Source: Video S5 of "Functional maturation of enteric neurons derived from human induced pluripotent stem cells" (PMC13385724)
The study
The authors differentiate two control human iPSC lines (WAB-00033 and WAB-00263) into enteric nervous system cells in a dish, and use gene expression, immunostaining and live calcium imaging to follow the cultures over about two months.

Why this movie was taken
It is a recording at day 57 (D57) of differentiation with no stimulus or agonist applied; the printed label "Spontaneous activity" names this type of recording. Cells are loaded with the calcium dye Fluo-4 AM, shown in grey (brighter when intracellular calcium rises). The dye does not distinguish neurons from glia, and no cell-type marker is shown. Single panel, widefield fluorescence, 20x objective, 37°C, 2 frames per second for 2 min; clock at top left (mm:ss). No scale bar. Which of the two lines is filmed is not stated. Fields were chosen where individual cell bodies could be resolved.

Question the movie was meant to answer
Without stimulation, does calcium signal change in these cells over the recording, and if so in which cells, when, and with what relation between cells?

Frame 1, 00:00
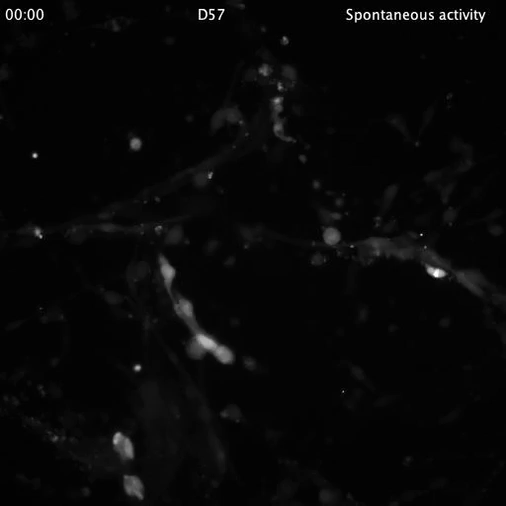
These cells are human enteric neurons and probably glia, differentiated from iPSCs to resemble the gut's intrinsic nervous system. In the gut, neurons and glia cluster in ganglia joined by fibre bundles. Here too, cell bodies line up along long, faint strands that are probably bundled processes, and one chain of about four or five somata is joined by a thick process.

In neurons, action potentials open voltage-gated calcium channels, so Fluo-4 brightens quickly and fades over seconds as pumps and exchangers clear the calcium. Glia, and neurons responding through G-protein-coupled receptors, can also release calcium from the ER, usually more slowly. At two frames per second the dye can report bursts or slow waves, but not single spikes. With no agonist added, any rise must come from the cells' own excitability or from signals passing between them.

At this moment the chain, a pair of somata apart from it and one very bright cell beside the right-hand strand stand out, while most cells are dim. One frame cannot show whether they are active: Fluo-4 brightness also depends on dye loading and cell thickness, and small, round, intense bodies may be dying cells or debris. This frame therefore serves as the baseline for each cell.

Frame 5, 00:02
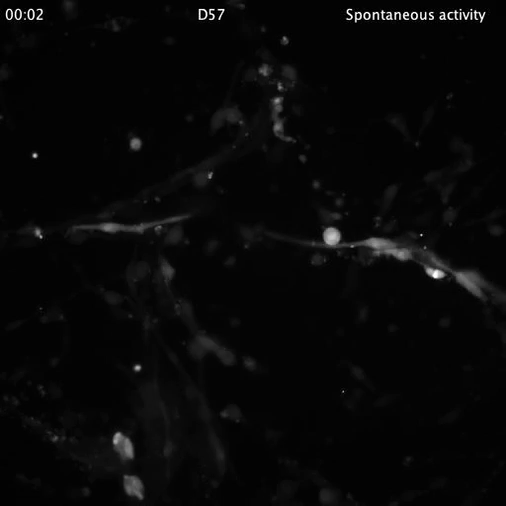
The culture is spontaneously active, and different groups of cells take turns. The chain of somata was already in a calcium transient when recording began: all its cells dim together over about two seconds, as expected when calcium is pumped and exchanged out after firing stops. Its first frame was therefore not a resting baseline. Meanwhile a long thin process below the chain, with a small soma on it, brightens within half a second and then fades.

As the chain dims, a beaded structure near the top brightens, and half a second later the right-hand strand fires strongly with its process, the round soma beside it and a separate spindle-shaped cell in the left-hand strand. This abrupt rise suggests firing with calcium entry through voltage-gated channels, though fast store release is possible; in late fetal mouse enteric neurons, spontaneous transients need both sodium and L-type channels and are reduced by 2-APB, which blocks store release (PMC11363105). The near-synchrony could mean coupling, shared input or chance.

The brightest cell does not brighten but is displaced by almost a tenth of its length as the strand fires, while the isolated pair stays still. The strand probably twitches, so some of its cells may be contractile rather than neuronal.

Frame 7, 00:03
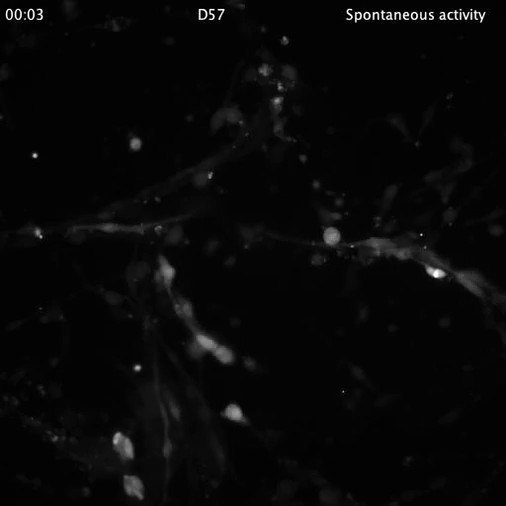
The chain of somata fires a second time, about two to three seconds after its first transient began to fade. All its main cells and the process joining them brighten within a single half-second step, then are already dimming at the next. The same cells dimming together and now rising together makes chance less likely and favours coupling within the chain or a shared input. Two events do not yet make a rhythm. A faint cell just beyond its end does not join, so proximity alone does not recruit a cell.

A thin process and a spindle-shaped cell in the bundle below rise with the chain. A lone soma below it lights up only half a second later. Fast synaptic transmission takes milliseconds, so that lag suggests a multi-step route, a slower signal or independent firing.

Meanwhile the right-hand strand and the left spindle-shaped cell fade together, as calcium is probably cleared; the round soma falls more slowly. The isolated pair and the brightest cell remain steady.

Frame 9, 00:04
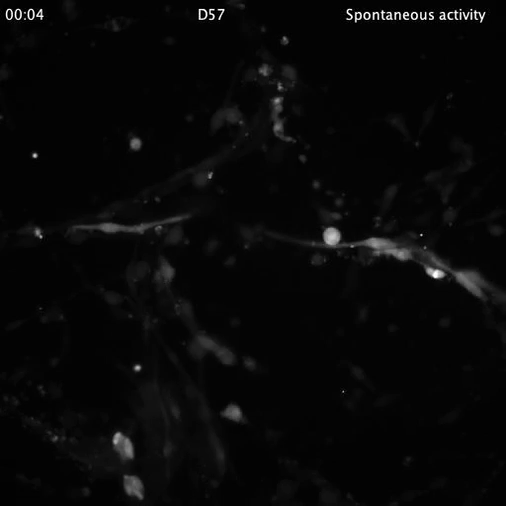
The right-hand strand and the left spindle-shaped cell fire together a second time, two seconds after their first shared rise. Both are still fading half a second earlier, then brighten within a single step, along with the round soma and the thin process running past it toward the left strand. A repeat across this distance makes chance less likely and suggests a shared input or a connecting pathway, perhaps through processes too thin or dim to see. The chain, which lies closer to the spindle-shaped cell, dims instead, so functional grouping does not simply follow distance. The two groups have now fired in turn twice, but this is too few to show that one drives or inhibits the other.

The beaded, curved structure near the top, probably a process or a small cell cluster, again brightens half a second before the strand, so it could lie on a pathway leading to it, though two repeats are few. The brightest cell is again displaced as the strand fires and slides back as it dims, so movement follows calcium in the strand. The lone soma below the chain fades as calcium is probably cleared. The isolated pair remains steady.

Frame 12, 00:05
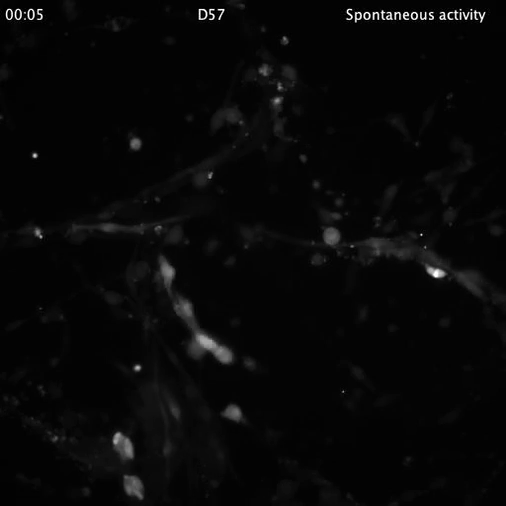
The chain of somata fires a third time, again two to three seconds after its last transient. Its main cells and joining process brighten within one half-second step, and the cell attached to its side rises more weakly. Three shared events make coupling or a common input more convincing and hint at a recurring burst, though the rhythm is still unproven. The faint cell beyond its end again stays out.

The lone soma below fires half a second before the chain this time, whereas it followed last time. This weakens the idea that the chain drives it by a fixed route and favours independent firing. In the bundle, a thin process brightens about a second before the chain and a spindle-shaped cell half a second before, so their earlier coincidence with it may not reflect strict coupling.

The right-hand strand and left spindle-shaped cell fade together, with the round soma slower, probably as calcium is cleared. The groups have alternated again, but similar intervals alone could produce this without inhibition. The isolated pair stays steady.

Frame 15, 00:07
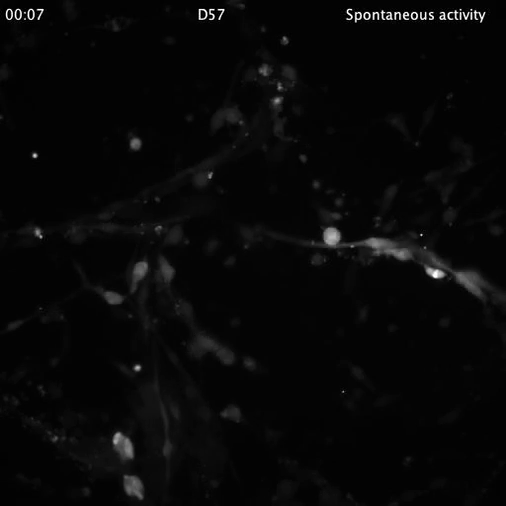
A third group of cells joins in, showing that cells that look quiet can still be active. A rounder soma beside the top of the chain and a second soma a short way out from it, both dim until now, brighten within one half-second step, along with the branching processes of the outer one and a small swelling or cell further along them. The rise follows the chain's peak by about half a second and fades more slowly than the chain does. The filled processes suggest connected neurons firing together, though glia cannot be excluded. One event after three chain transients does not show that the chain drives them.

The long thin process in the bundle below, with its small soma, brightens half a second later. It already fired three times at two-second intervals while these two somata were silent, so its own rhythm explains this better than a downstream pathway.

As the chain and lone soma fade, the right-hand strand, its process and the round soma fire a third time, three seconds after their last rise. The left spindle-shaped cell has not joined by this frame, which weakens the earlier case for a reliable link with the strand. The isolated pair remains steady.

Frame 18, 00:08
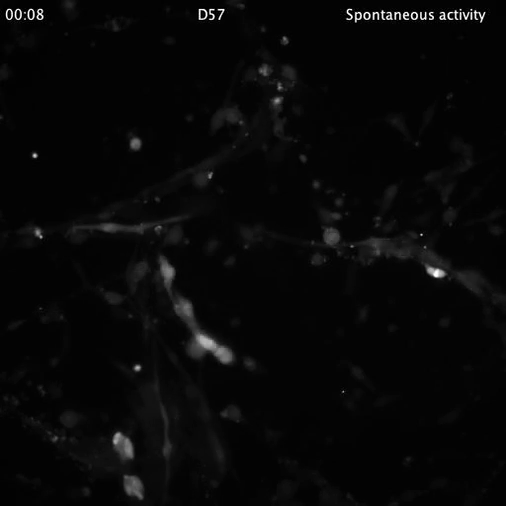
The left spindle-shaped cell does fire with the right-hand strand, but late: it and its long process brighten half a second after the strand's third rise. This corrects my last note, which took its absence as weakening their link. The delay still argues against tight electrical coupling and fits a multi-step route or two separate rhythms drifting in phase.

As the strand dims, with calcium probably being pumped out, the chain fires a fourth time, roughly three seconds after its last rise. Its somata and joining process go from dim to bright in one half-second step. The recurrence now looks like regular bursting, from pacemaker-like cells or network feedback; the movie cannot tell which.

The two somata beside the chain fade and have not joined by this frame, nor has the lone soma. Half a second before the chain, a dim soma near the steady isolated pair and a thin process low in the bundle brighten modestly, perhaps independently.

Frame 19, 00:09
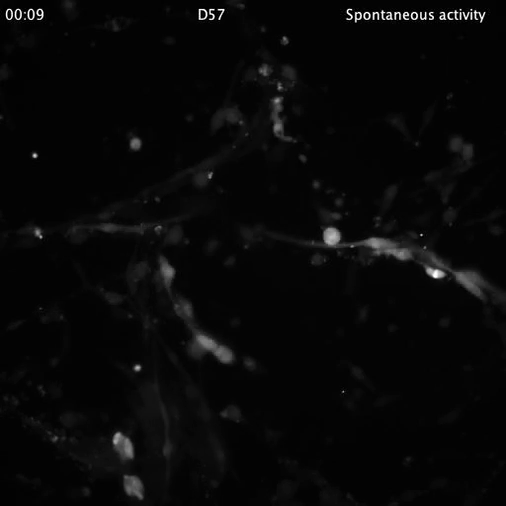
The right-hand strand fires a fourth time, two seconds after its last rise. Its somata, the process running toward the left strand and the round soma beside it all brighten in one half-second step. This speed and recurrence again favour bursting with calcium entry over slow release from stores. The chain is already fading, so the two groups have kept their order for four rounds. But the strand's delay after the chain has shrunk from about 1.5 seconds in the second and third rounds to half a second now, which favours two rhythms drifting past each other over a fixed connection.

The left spindle-shaped cell is still dimming from its late transient. It may lag again, or its rhythm may be slipping relative to the strand's.

The curved, beaded structure near the top lights up along its lower part for the third time. All three rises fall close to a strand event, but this one is in the same step rather than before it, and the strand's third burst had none, so any link is not obligatory. Two round somata above the strand, dim until now, brighten modestly and may be newly recruited or independent. The dim soma near the isolated pair fades, supporting a brief transient there, while the pair stays steady.

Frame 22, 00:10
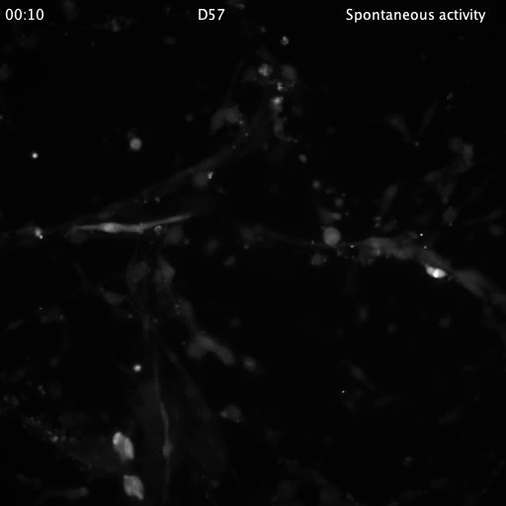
The left spindle-shaped cell fires half a second after the right-hand strand peaked, so it lags for a second round running. It dims slightly, then brightens again along its whole length a second later, when the strand is already nearly dim. A double rise suggests two closely spaced bursts, so the cell probably has some excitability or input of its own; the strand alone does not explain its timing.

The strand and chain fade together over about 1.5 seconds, and the round soma again lags, perhaps because a bulky cell body clears calcium more slowly than thin processes. The lower part of the beaded structure and the two somata above the strand dim too, so their rises were transient.

The long thin process in the bundle and its small soma rise again along their whole length, in the same step as the spindle-shaped cell's second rise. They have fired about every two seconds since the start whatever the chain or strand was doing, so this is probably one neuron with its own steady rhythm, and the coincidence may be chance. The dim soma near the isolated pair does not rise with them, so its earlier transient was a separate event. The isolated pair stays steady.

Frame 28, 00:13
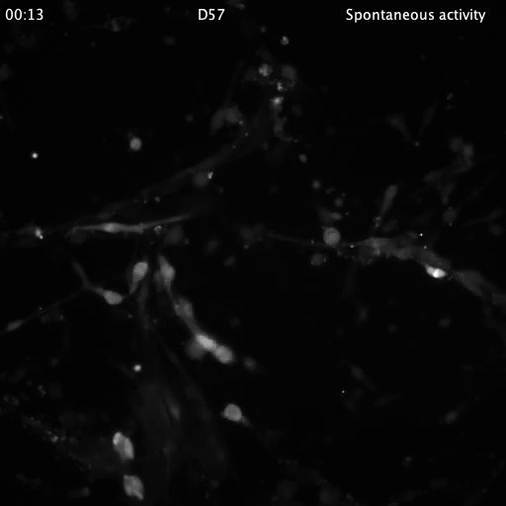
The chain keeps bursting: it fires a fifth and sixth time 2.5 seconds apart, each a single-step rise, with the right-hand strand's fifth transient between them. The chain's interval has shortened slightly from about three seconds, so it behaves like a recurrent burster, though the source of the rhythm remains hidden.

The two somata beside it fire twice, always together and with their branching processes. They first rise in the same half-second step as the chain, then half a second before it, whereas at 00:07 they followed it. This shifting order argues against the chain simply driving them, and suggests their own rhythm, weak coupling or a shared input. The small spindle-shaped cell in the bundle rises with them both times, but it also fired with the chain before they joined.

The lone soma skips the chain's fifth transient but joins the sixth, so its participation is intermittent. A small cell far below the strand lights up at 00:11 and fades over about three seconds, and an elongated cell above the strand brightens half a second after the strand; both are perhaps newly recruited. The left spindle-shaped cell now bursts about every 1–1.5 seconds, faster than the strand and not in step with it, again loosening that link. The isolated pair stays steady.

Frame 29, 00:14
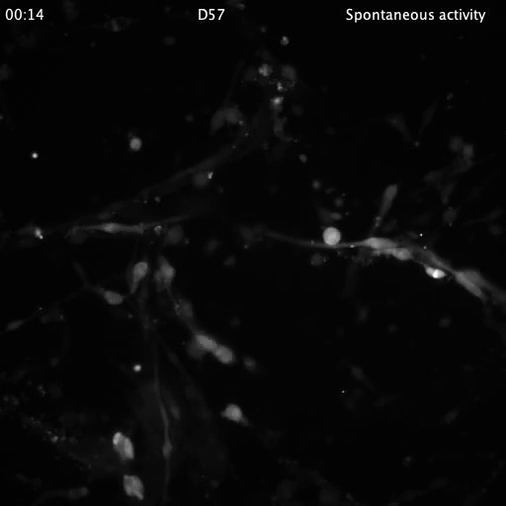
The right-hand strand fires a sixth time as the chain's sixth transient declines, so the two groups keep their alternating order. The strand's somata, the process running toward the left strand and the round soma all brighten in one half-second step, again favouring a burst with calcium entry. Individual spindle-shaped somata now stand out from the dim strand, so particular cells carry the activity rather than the whole bundle equally. The very bright cell touching them keeps its brightness but is displaced again, as at every strand burst so far, so the strand's cells may be contracting as well as firing. The elongated cell above the strand brightens again in the same step.

The left spindle-shaped cell and its long process instead fade while the strand rises. Its timing has slipped from coincident, to lagging, to out of step, which favours a separate rhythm over a fixed link.

In the bundle below, the thin process and its small soma brighten as the two somata beside the chain dim. This matches the order seen at 00:07, but the process also fired at about 00:10 and 00:12, keeping its interval of about two seconds, so the match probably reflects its own rhythm rather than a downstream pathway. The isolated pair stays steady.

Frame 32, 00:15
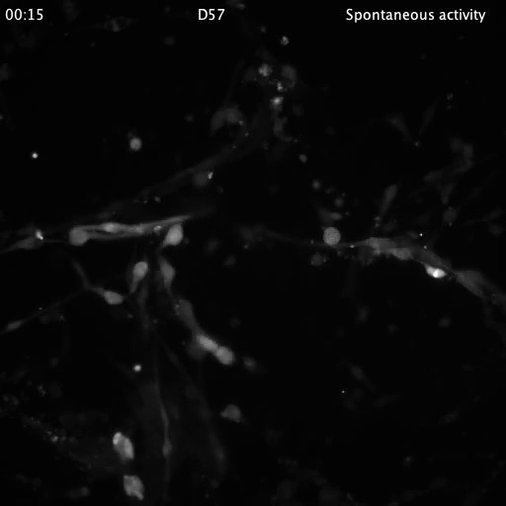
A further pair of cells, probably neurons, joins in along the left strand. Two round somata, dim until now, light up in one half-second step at either end of the spindle-shaped cell, together with a process running between them beside that cell. The filled process suggests that they are connected, and the abrupt rise favours calcium entry during firing. They peak in the same step as the chain's seventh transient, but this is a single coincidence. The spindle-shaped cell's process brightens a second earlier, dips, then brightens again with them, consistent with its own bursts about a second apart; overlap with the new process could add to the later signal.

The chain itself is weakening. Its seventh transient comes only two seconds after the sixth and is clearly smaller in most of its somata, and the cell attached to its side barely responds. Residual calcium or accumulating inactivation may be limiting each burst.

The two somata beside the chain fire half a second before it, as in the previous round. Their shift from following to leading fits a slightly faster rhythm or changing coupling, and again argues against the chain driving them.

The right-hand strand fades, its round soma more slowly. The lone soma fades too and skips this round, and the isolated pair stays steady.

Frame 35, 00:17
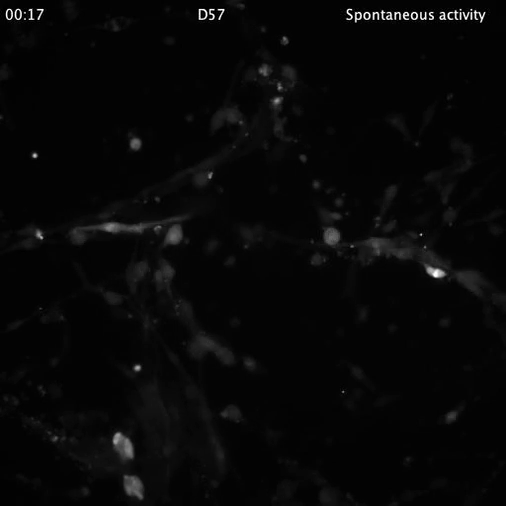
The right-hand strand fires a seventh time just as the chain's seventh transient declines, so their alternating order holds for another round. Its somata, the round soma and the process running toward the left strand rise within one half-second step or two, then fade over about a second. This again fits a brief burst of calcium entry followed by clearance. The strand now follows the chain by only half a second, against about 1.5 seconds at first, so the alternation looks like two rhythms sliding past each other rather than one group triggering the other at a fixed delay.

The newly joined pair on the left strand recovers together: both somata and their joining process lose about half of their rise within 1.5 seconds, the soma nearest the chain keeping slightly more. They probably clear calcium at similar rates. The spindle-shaped cell between them stays bright because its next burst starts before the last has been cleared.

The small cell far below the strand, which fired at 00:11, brightens a second time, half a second after the strand peaks. It did not respond to the strand's burst at 00:14, so it probably follows its own schedule. The faint cell beyond the chain's end stays dim, and the lone soma and isolated pair show no new rise.

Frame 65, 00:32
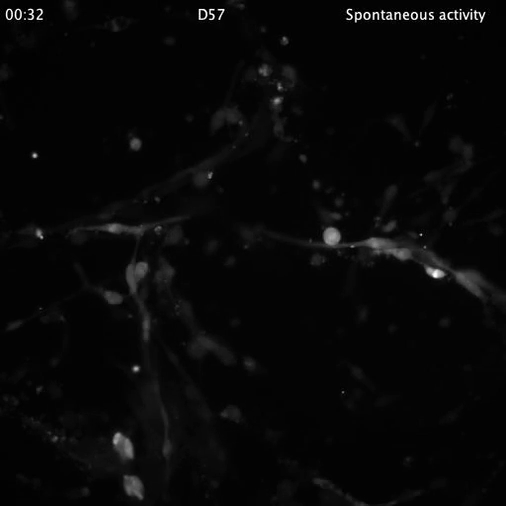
The chain falls silent: after its weak seventh transient it does not fire again in this interval, and all its somata stay at baseline. The right-hand strand continues without it, firing seven more times between 00:18 and 00:32 at intervals of 1.5–3.5 seconds, so its rhythm never depended on the chain. The brightest cell is displaced with each of these bursts.

A new cell appears at about 00:19: an elongated soma touching the rounder one beside the chain lights up alone, with a thin process on each side. The rounder soma fires with its branching partner at 00:21, without it; at 00:27 and now both fire together or within half a second. These are probably two neurons only loosely coupled.

The elongated soma's descending process meets the lower descending process, but the lower one, with its small soma, fires eight times at about two-second intervals, against three for the elongated soma. They are therefore separate cells.

The left-strand pair fires again at 00:19, strongly and together, then stops. The lone soma fires at 00:26 with the chain silent, so it needs no chain burst. The left spindle-shaped cell keeps bursting every 1–1.5 seconds, and thin processes far below the strand light up now. The isolated pair stays steady.

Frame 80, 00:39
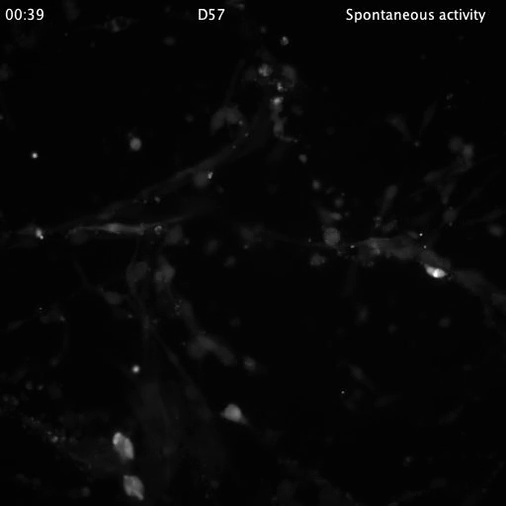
The chain of somata stays silent, yet the lone soma below it lights up at 00:39. This again shows that it can fire without a chain burst, through its own excitability or another input.

The right-hand strand keeps its rhythm, with bursts at about 00:33, 00:35 and 00:37, each followed by a fall toward baseline. The first two match the earlier ones in strength and the third is somewhat weaker. Its somata, process and round soma still rise together, and the brightest cell is still displaced with each burst.

The rounder soma, its branching partner and the elongated soma beside the chain are all quiet. The lower descending process and its small soma also pause, missing about two cycles, then resume at 00:36 and 00:38 with the same two-second interval and size. This cell can therefore stop and restart its rhythm without any visible partner, as expected if the pacemaking is its own, though an unseen input could do the same. The left spindle-shaped cell bursts throughout, every 1–1.5 seconds.

The two round somata above the strand rise together at 00:36 and stay raised for several seconds, slower than the strand's bursts. The isolated pair stays steady.

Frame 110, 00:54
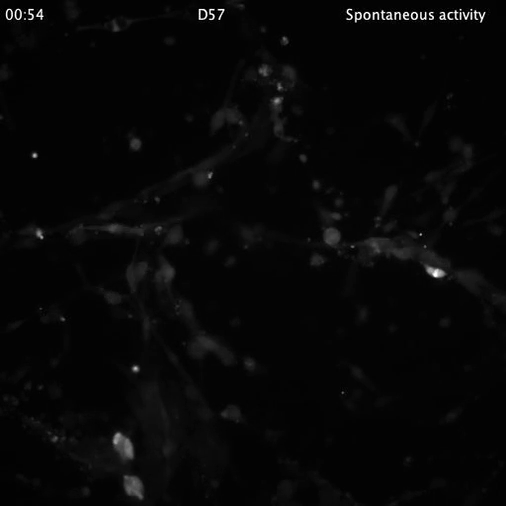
The right-hand strand goes on bursting without the chain, firing six times between 00:40 and 00:53. Each burst rises in about one half-second step and falls nearly to baseline before the next, so these are repeated bursts and not a sustained rise. Their interval lengthens from about two to as much as 3.5 seconds, so the strand may be slowing.

The elongated soma beside the chain and its own descending process become regular, firing at 00:41, 00:44, 00:48 and 00:52. The lower descending process and its small soma fire seven times in the same period, at about two-second intervals, so the two cells coincide only now and then. After 20 seconds of silence the rounder soma fires at 00:52 with its branching partner, in the same step as each other and as the elongated soma.

The lone soma fires at 00:46 and the left-strand pair together, though weakly, at 00:50. A bipolar cell far from both strands brightens along both thin processes at 00:44 and again at about 00:52 and 00:54; a weaker rise at 00:29 shows it was not silent before. The left spindle-shaped cell still bursts every 1–1.5 seconds, so its overlap with any one neighbour means little. The chain stays silent and the isolated pair steady.

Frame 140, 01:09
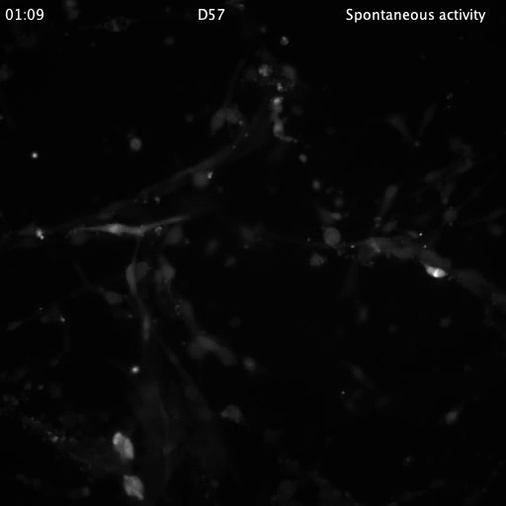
The right-hand strand stops. It fires once more at 00:55, shows a small rise at 00:58 and then stays at baseline, about 40 seconds after the chain fell silent. The brightest cell, displaced with every strand burst until now, comes to rest as well, which supports the view that the strand's own activity was moving it.

The cells on the left continue. The rounder soma beside the chain and its branching partner fire at 00:55, 00:57, 01:00, 01:02 and 01:05, each time in the same half-second step. They have never fired apart, which favours tight coupling, perhaps electrical, though one shared input would look the same. The elongated soma and its descending process fire within about a second of them at 00:56, 01:00, 01:02 and 01:05, then alone at 01:09. This closer pairing suggests an intermittent link.

The lower descending process keeps its rhythm at intervals of 1.5–3 seconds, and the left spindle-shaped cell bursts every 1–2 seconds. The lone soma fires at 01:02 and 01:06. The beaded structure brightens at 01:09 with the strand silent, so its early coincidences with the strand were not obligatory. The chain stays silent and the isolated pair steady.

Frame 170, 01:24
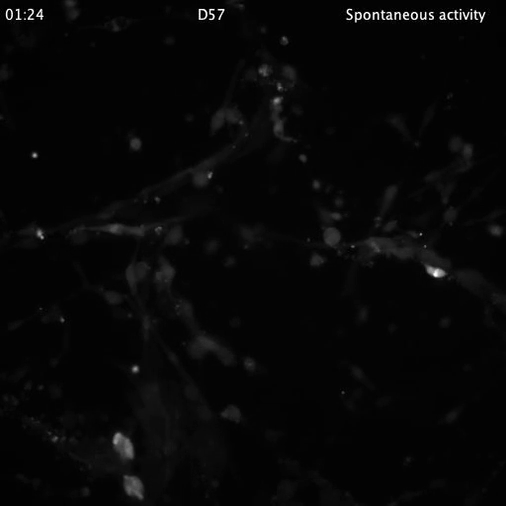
Activity is now carried by a few cells, each with its own timing, while the chain, the strand and the rounder soma with its branching partner stay silent. The left spindle-shaped cell fires a dozen times at intervals of 1–1.5 seconds. The elongated soma and its own descending process fire at 01:13, 01:17 and 01:23. The lower descending process fires six times, with a pause of about four seconds before 01:16. The two cells fire close together at 01:17, but most of the lower cell's bursts have no partner, so they remain separately excitable.

The lone soma fires at 01:14 and 01:20, and the small spindle-shaped cell in the bundle, silent since the first 20 seconds, fires once at 01:20.

A round cell beyond the far side of the strand behaves differently. It rises slowly over about three seconds from 01:16, stays raised for about three more and is still fading now. This is much slower than the bursts and could be glial or store-driven signalling; in mouse colon, enteric glia can show longer calcium responses than neurons (PMC4639702), but no marker here identifies it. The two round somata above the strand also stay raised for seconds. The isolated pair dims only slowly and smoothly, as expected from mild bleaching.

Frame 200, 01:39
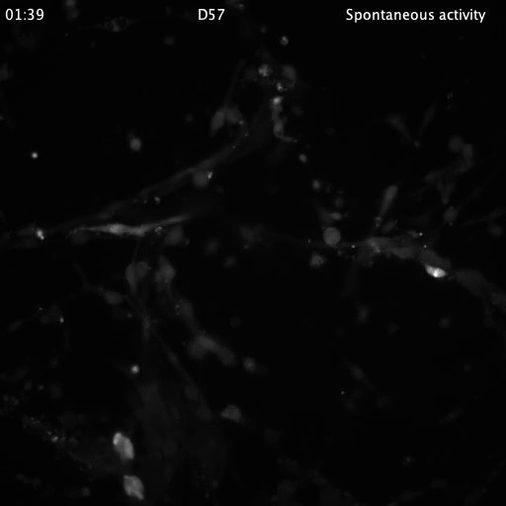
Two cells now carry most of the activity. The left spindle-shaped cell and its long process fire ten times in these 15 seconds, at intervals of 1–2 seconds. It never returns to the resting level of its first seconds, because each burst begins before calcium from the last has been cleared. The elongated soma beside the chain has become a regular burster too: with its descending process it fires at 01:26, 01:28, 01:30, 01:32, 01:34 and 01:38, mostly about two seconds apart, although each rise is only about half as large as its first ones. Its bursts often overlap the spindle-shaped cell's, but that cell fires so often that chance would give the same overlap.

The lower descending process and its small soma fire less regularly, at 01:25, 01:29, 01:30, 01:34 and 01:36. At 01:30 and 01:34 they rise with, or half a second before, the elongated soma and at 01:29 without it, so the two cells remain separate and only sometimes coincide.

A neighbouring thin process low in the bundle fires once at 01:29 and the lone soma at 01:32. The slow round cell beyond the strand fades to baseline over more than ten seconds. The chain, the strand and the rounder soma with its partner show no full burst, and the isolated pair shows no transient.

